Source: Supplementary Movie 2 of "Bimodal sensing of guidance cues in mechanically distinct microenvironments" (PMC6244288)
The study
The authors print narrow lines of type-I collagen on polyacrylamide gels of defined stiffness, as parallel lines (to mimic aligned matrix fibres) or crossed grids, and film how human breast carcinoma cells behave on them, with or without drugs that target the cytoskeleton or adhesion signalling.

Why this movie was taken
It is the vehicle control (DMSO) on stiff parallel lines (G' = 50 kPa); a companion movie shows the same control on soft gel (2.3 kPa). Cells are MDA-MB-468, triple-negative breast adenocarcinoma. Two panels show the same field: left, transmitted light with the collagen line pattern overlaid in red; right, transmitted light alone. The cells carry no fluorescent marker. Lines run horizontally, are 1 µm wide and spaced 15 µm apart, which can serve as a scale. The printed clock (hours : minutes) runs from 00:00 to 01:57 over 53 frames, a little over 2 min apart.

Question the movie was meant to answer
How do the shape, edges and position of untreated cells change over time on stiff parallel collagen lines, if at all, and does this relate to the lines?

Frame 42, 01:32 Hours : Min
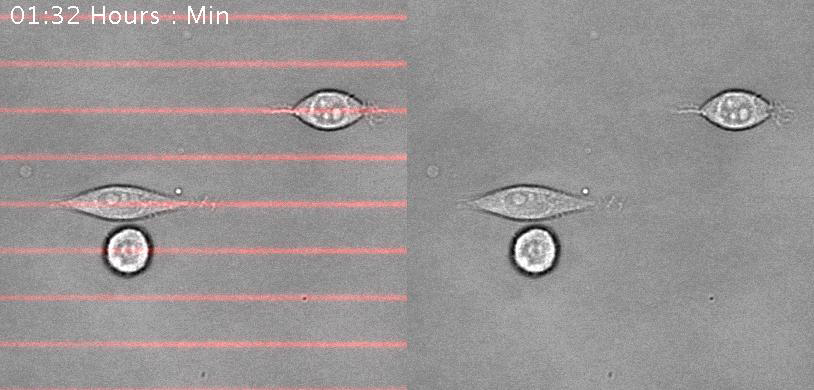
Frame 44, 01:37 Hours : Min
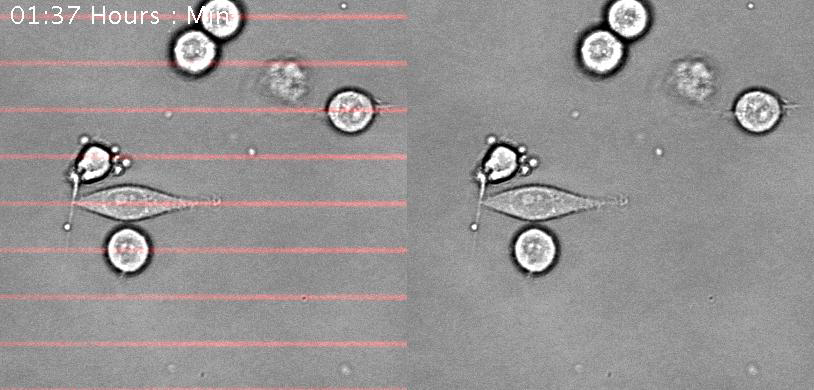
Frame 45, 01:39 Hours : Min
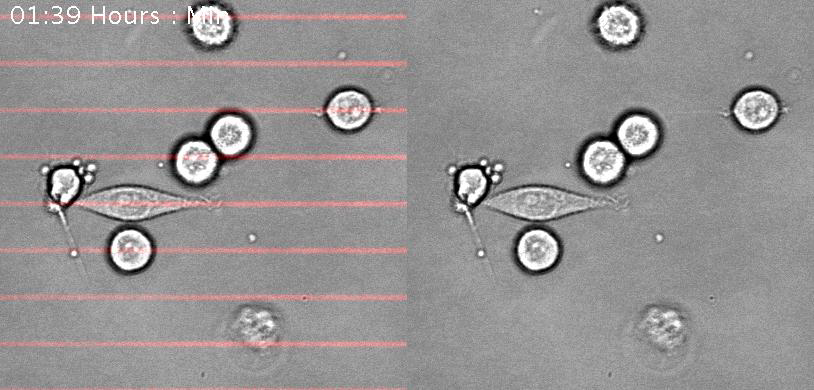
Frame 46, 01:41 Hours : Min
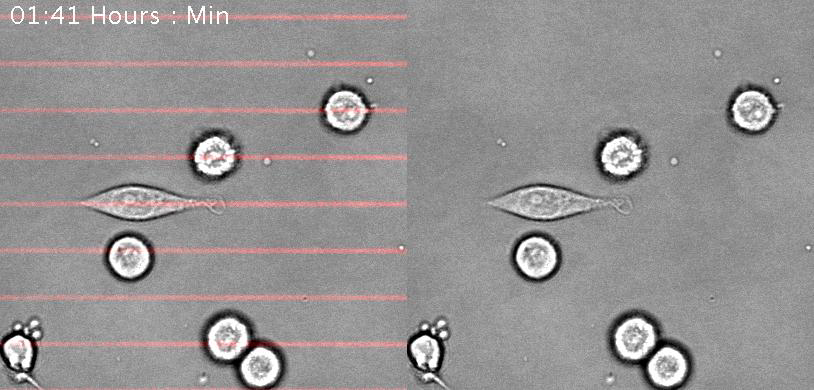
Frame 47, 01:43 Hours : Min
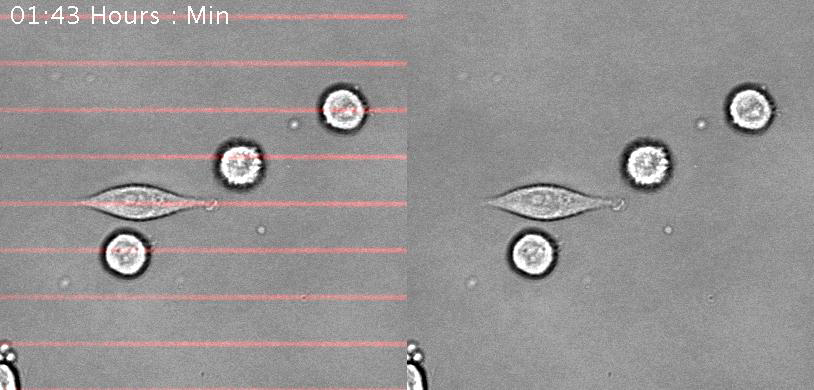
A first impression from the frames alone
The late 'migration' looks like nucleus and body shifting inside an almost fixed footprint. Seen: from about 01:30 to 01:57 the nucleus and widest part of the body move several micrometres toward the tufted end, but by eye the leading tip stays within a few micrometres of its 01:30 position. The rear end first shortens, then sends a process back by 01:57 to nearly its old place, so the occupied stretch of line is similar before and after. This revises note 17, which called it one-way movement of the cell. Established: nucleus and edge can move separately in elongated cells. Inference: forward actomyosin pull or loss of rear tension moves the nucleus while the front anchor holds. It may be an internal repositioning step rather than migration, or the body-advance phase of a saltatory cycle.

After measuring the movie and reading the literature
Cell body slides forward after rear lets go
One breast cancer cell on a collagen line first extended one end, and shortly afterwards its other end pulled in, just as floating debris was touching it, and the whole cell body with the nucleus slid about 9 µm towards the extended end, whose tip hardly moved.

What could not be tested comes first: there is no traction, adhesion or myosin signal, no second stiff DMSO movie, and one frame per 2.25 min. Cause and mechanism stay open, and the full sequence is seen in 1 cell, 1 of the 2 spread cells here and in 0 of 5 other movies.

The first reader saw correctly that the spread cell's nucleus and body move along the line while its leading tip hardly moves. A dark speck on the gel stays put, so drift is not the cause. The nucleoli are nearly still up to frame 43, move 2.8 µm in one frame interval, and reach 8.6 µm by frame 53. The front fringe advances 1.3-2 µm in that time.

Two points change the meaning. First, the nucleus does not shift inside the cell: rear edge, outline and front edge move 9.6, 8.7 and 7.8 µm. The body travels almost as one piece into a protrusion that had advanced about 5-6 µm beforehand. Counted from frame 30, tip and nucleus advance almost equally (about 7-8 and 9 µm), so the fixed-footprint look holds only in the late window. The rear fringe withdraws about 9 µm and regains about half, seen only in the last frame.

Second, the onset is abrupt, and floating debris lies against the rear tip in that very interval. It may have helped to dislodge the rear. Against this, the rear fringe had already drawn in or faded by about 4 µm, and the upper cell pulled in its rear and moved its nucleus 6.7 µm with no debris on it; that cell then rounded up. A decelerating curve fits better than a line, as loss of a tensed tether would give, but the tension is inferred and a slow advance continues.

Of the other movies, the soft control has a sliding body with a stationary trailing process but a continuously advancing front; the CK666 stiff cell barely moves; three were only sampled.

The source paper prints this cell in Supplementary Figure 5, debris and shift included, yet its cartoon has no body-movement arrow there and its legend concerns oscillation. Nearest paper opened: cells on 1D fibres move by stick-slip, with slingshot rear retraction and nucleus and body together; a review treats lanes similarly.

Verdict: observation real; "internal repositioning" not supported; "body-advance phase of a saltatory cycle" is the better description of this one event. Ordinary, with a possible accidental trigger. Faster imaging with paxillin and traction, and deliberate rear detachment by micropipette, would decide it.

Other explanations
1. Debris knocked or pulled the rear off, with recoil following. For: contact and the largest step share one frame interval. Against: the rear fringe had already drawn in about 4 µm in frames 34-43, the front had already advanced, and the upper cell's rear pulled in without visible contact. Timing of 1 event at 2.25 min per frame cannot decide. As a contributing trigger about 0.35; compatible with the best explanation.
2. Nucleus repositioned inside a fixed cell. Against: both body edges and outline move 7.8-9.6 µm, nucleoli 8.6 µm. About 0.05.
3. Stage drift or bulk flow. Against: specks fixed. The round neighbour does move about 1-2 µm in the same direction late on, with about ±1 µm noise, so a small push by flow is not excluded, but it is far less than 9 µm. About 0.03.
4. Ordinary migration in which the tip advances as far as the body. Within frames 43-53 it does not (1.3-2 versus 8.6 µm). Over frames 30-53 it nearly does: tip about 7-8 µm, nucleoli about 9 µm. So the fixed-footprint look depends on the window chosen. About 0.15.
5. Early rounding up, as in the upper cell. Against: still spread, with a new rear process, at frame 53; the movie ends there. About 0.1.

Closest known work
PMC9982589 (opened, passages), nearest: wild-type cells on 1D fibres migrate by stick-slip; the leading edge keeps growing, the trailing edge retracts "in a slingshot manner", and nucleus and body displace synchronously. Same: rear slingshot and body-nucleus coupling. Differs: other cells on suspended fibres; here the front tip nearly stops during the body step.
PMC11062138 (opened, passages): review of 1D-lane migration by front, nucleus and back kymographs; stick-slip, protrusions at both ends, and a state in which the back oscillates while the front moves steadily. Same framework, includes MDA-MB-231; differs in fibronectin lanes.
PMC6941913 (Hennig 2020, stick-slip on 1D lines): not in the open collection, not read; known only as cited in the review.
PMC11790904 and PMC7490296 (abstracts only): process extension then soma translocation in neurons.
Left as new: only the coincidence of debris contact with the rear release, in 1 event.

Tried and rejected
Stage drift (specks fixed). Nucleus sliding inside a stationary cell (all body landmarks move). A strictly fixed footprint (it shrinks about 7 µm and the rear regains only about half). Single-frame fringe tips were noisy, so frame-averaged maps were used; the front value for frames 34-36 was contaminated by a passing bead. Automatic body edges in frames 45-46 were corrupted by debris and not used. The upper-cell nuclear match at frame 44 (0.45) was discarded. Literature searches for tail-release recoil found nothing closer.

